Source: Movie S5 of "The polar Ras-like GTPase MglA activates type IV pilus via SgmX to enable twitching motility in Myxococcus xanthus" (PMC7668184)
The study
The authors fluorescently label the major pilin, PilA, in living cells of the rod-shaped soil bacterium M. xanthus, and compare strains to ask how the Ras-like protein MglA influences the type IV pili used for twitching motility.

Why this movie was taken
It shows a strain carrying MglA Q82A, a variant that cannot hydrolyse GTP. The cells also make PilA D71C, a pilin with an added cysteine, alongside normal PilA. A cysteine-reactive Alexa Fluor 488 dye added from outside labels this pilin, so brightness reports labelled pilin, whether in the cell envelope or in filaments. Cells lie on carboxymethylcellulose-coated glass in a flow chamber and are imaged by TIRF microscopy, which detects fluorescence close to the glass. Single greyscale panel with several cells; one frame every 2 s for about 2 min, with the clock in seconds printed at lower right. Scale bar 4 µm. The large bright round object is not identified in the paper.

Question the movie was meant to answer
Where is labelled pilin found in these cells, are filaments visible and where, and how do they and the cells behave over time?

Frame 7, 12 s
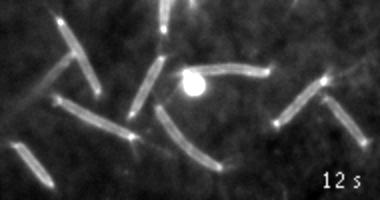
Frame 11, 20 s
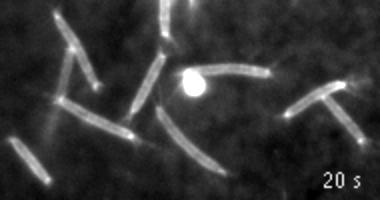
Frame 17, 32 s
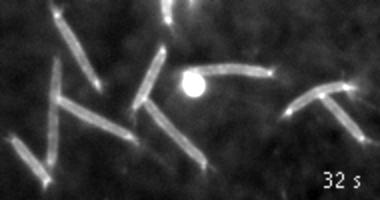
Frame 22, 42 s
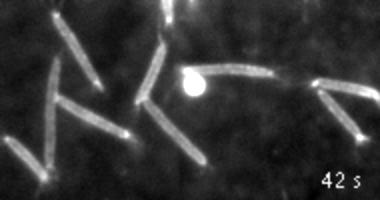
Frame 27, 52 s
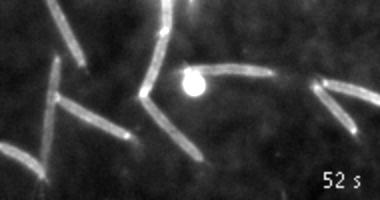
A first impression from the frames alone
Bend held over a pivot, then sudden straightening and a run. The right-hand rod bows increasingly over the neighbour's pole from 16 to 34 s with filaments at both ends, is straight by 36 s with its rear pole swung round, then glides off. The whole release fits in one 2 s step after nearly 20 s of loading. This looks like elastic storage followed by detachment of one end, so the outcome would be set by which attachment fails first rather than by a signalling switch. Brightness along its front also rises after release, which could mean the front is pressed closer to the glass.

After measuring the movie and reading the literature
Bent bacterium straightens as its rear swings
One rod-shaped bacterium bowed against a neighbour for about 10 seconds and was nearly straight in the next frame, its rear end having swung about 3 micrometres; a loosened rear end springing back is the likeliest cause, but the release itself was too fast to see.

What cannot be decided comes first. The release happens between two frames 2 s apart, no filament is seen to let go, and no movie removes the rear pili alone. The cause is therefore inferred from shape.

The shape change is real. A rod near the right edge swings onto a neighbour's upper pole at about 14 s. Its bend grows steeply after 26 s, reaches about 55 degrees at 34 s, and is about 9 degrees in the next frame. The rear pole jumps 3.0 um; its next largest step is 0.8 um. During loading the front half turns and the rear half keeps its direction; at release the rear half swings 29 degrees and the front about 5. A springy rod, held in front, bent over a pivot and freed at the rear would do this. The bright object shows no drift.

Parts of the first description fail. The rod crept forward while bent and its rear slipped just before release. The run was short. The front brightening lies within earlier variation in a movie that looks rescaled.

The closest repeat cuts both ways. In Movie S1 a lone wild-type cell also turns its front half first, to about 20 degrees, with the rear half following within one frame. That supports bending and recoil, but this cell has no neighbour and no visible rear filaments, and its rear moved only 0.4 um. Drag or body adhesion may be a sufficient rear hold. A filament streak lies behind the S5 rod's rear in the last bent frame, but similar signal appears at other times.

It is not general. Of eight measured rods with active pili, two show it and only one strongly; two S5 rods relaxed gradually and four S13 rods never snapped. Four rods without filaments did not snap either, so the counts do not prove that pili are required. The paper's finding that cells without PilA do not travel on this surface favours pili as the force. Signalling is not tested, because the rod never reversed.

The paper does not discuss bending or release; all four main figures and SI Figs S1 and S6 were viewed, and Fig. 1A2 shows the S1 bow without comment. Slingshots in Pseudomonas, tug-of-war in this MglA variant and elastic anchored Myxococcus rods are known. What is left as new is a single illustrated case with labelled pili. Faster imaging, with and without rear pili, would decide it.

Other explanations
(a) Rear pulled up by new pili from its own rear pole or from the central rod. For: faint fluorescence between those poles from about 34 to 46 s. Against: the rear moved 3 px right and 25 px up, not towards that pole, then went further away. About 15%, possibly adding to recoil.
(b) Rear held by body adhesion or drag and not by a pilus; same mechanics. For: S1, no rear filaments visible. About 50-60% as the nature of the anchor.
(c) Gliding motors supply the force or anchor; the listed RM386 genotype (DK1622 mglA Q82A) does not delete them. Against: cells without PilA do not travel on this surface (Fig. 2G), but that was shown in DZ2. About 8%.
(d) Fixed curvature turning in view. S9, without PilB, has a constant bow (17-24 deg; half-to-half 9-14 deg), so a bow alone is not evidence of pulling. Here the bend rises from near zero and collapses. Under 3%.
(e) Drift, splice or dropped frame: excluded by the fixed bright object and ordinary frame differences. Under 2%.

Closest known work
NEAREST OPENED: PMC4263163 (opened by keyword): P. aeruginosa crawling is slow pilus pulls plus fast 'slingshots', citing Jin 2011 for velocities 20 times higher. Same: slow pull, then fast pole movement. Differs: pole tracks, no body bending, no labelled pili, no neighbour as pivot.
PMC7519303 (opened by keyword): 34% of mglA Q82A cells have pili at both poles; hyperreversals of bipolarly piliated cells are read as tug-of-war. Same: opposing pili in this variant. Differs: EM and cell tracks; no live pili, bending or release in the passages seen.
PMC4014417 (opened by keyword): M. xanthus as elastic rods attached to the substrate and deformed in collisions between gliding cells. Same: anchored rod bent by a neighbour. Differs: gliding, no snap.
PMC4731782 (opened by keyword): pilus-driven single cells in methylcellulose; no bend, snap or slingshot passage returned.
NOT OPENED: Jin 2011 (PMC3150923, unavailable); 'earthquake-like' M. xanthus social motility, recalled lead only. Either could already cover slip and release.
LEFT AS NEW: one rod in which body bending, both poles' labelled filaments and the before/after of the release are visible together.

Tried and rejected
Front brightening as closer contact: within the earlier range, transient. Sustained run: the rear stalls within about 10 s. Need for a pivot or bipolar pili: contradicted by S1. Filament behind the rear as proof of anchoring: contrast not unique to loading, no residue left. Snapping as a general behaviour of piliated cells: 2 of 8, and 0 of 4 in S13. Force from curvature: no bending modulus verified. Measurement limits: the a check rear tracker often caught another pole (x=275), discarded; S1 first frame (37 deg) is a segmentation error; S10 cells are saturated, and one reached a 12 deg one-frame change at the highest threshold, treated as noise since travel was under 2 px; S1 half-angles scatter by several degrees, against an 11 deg step at release.

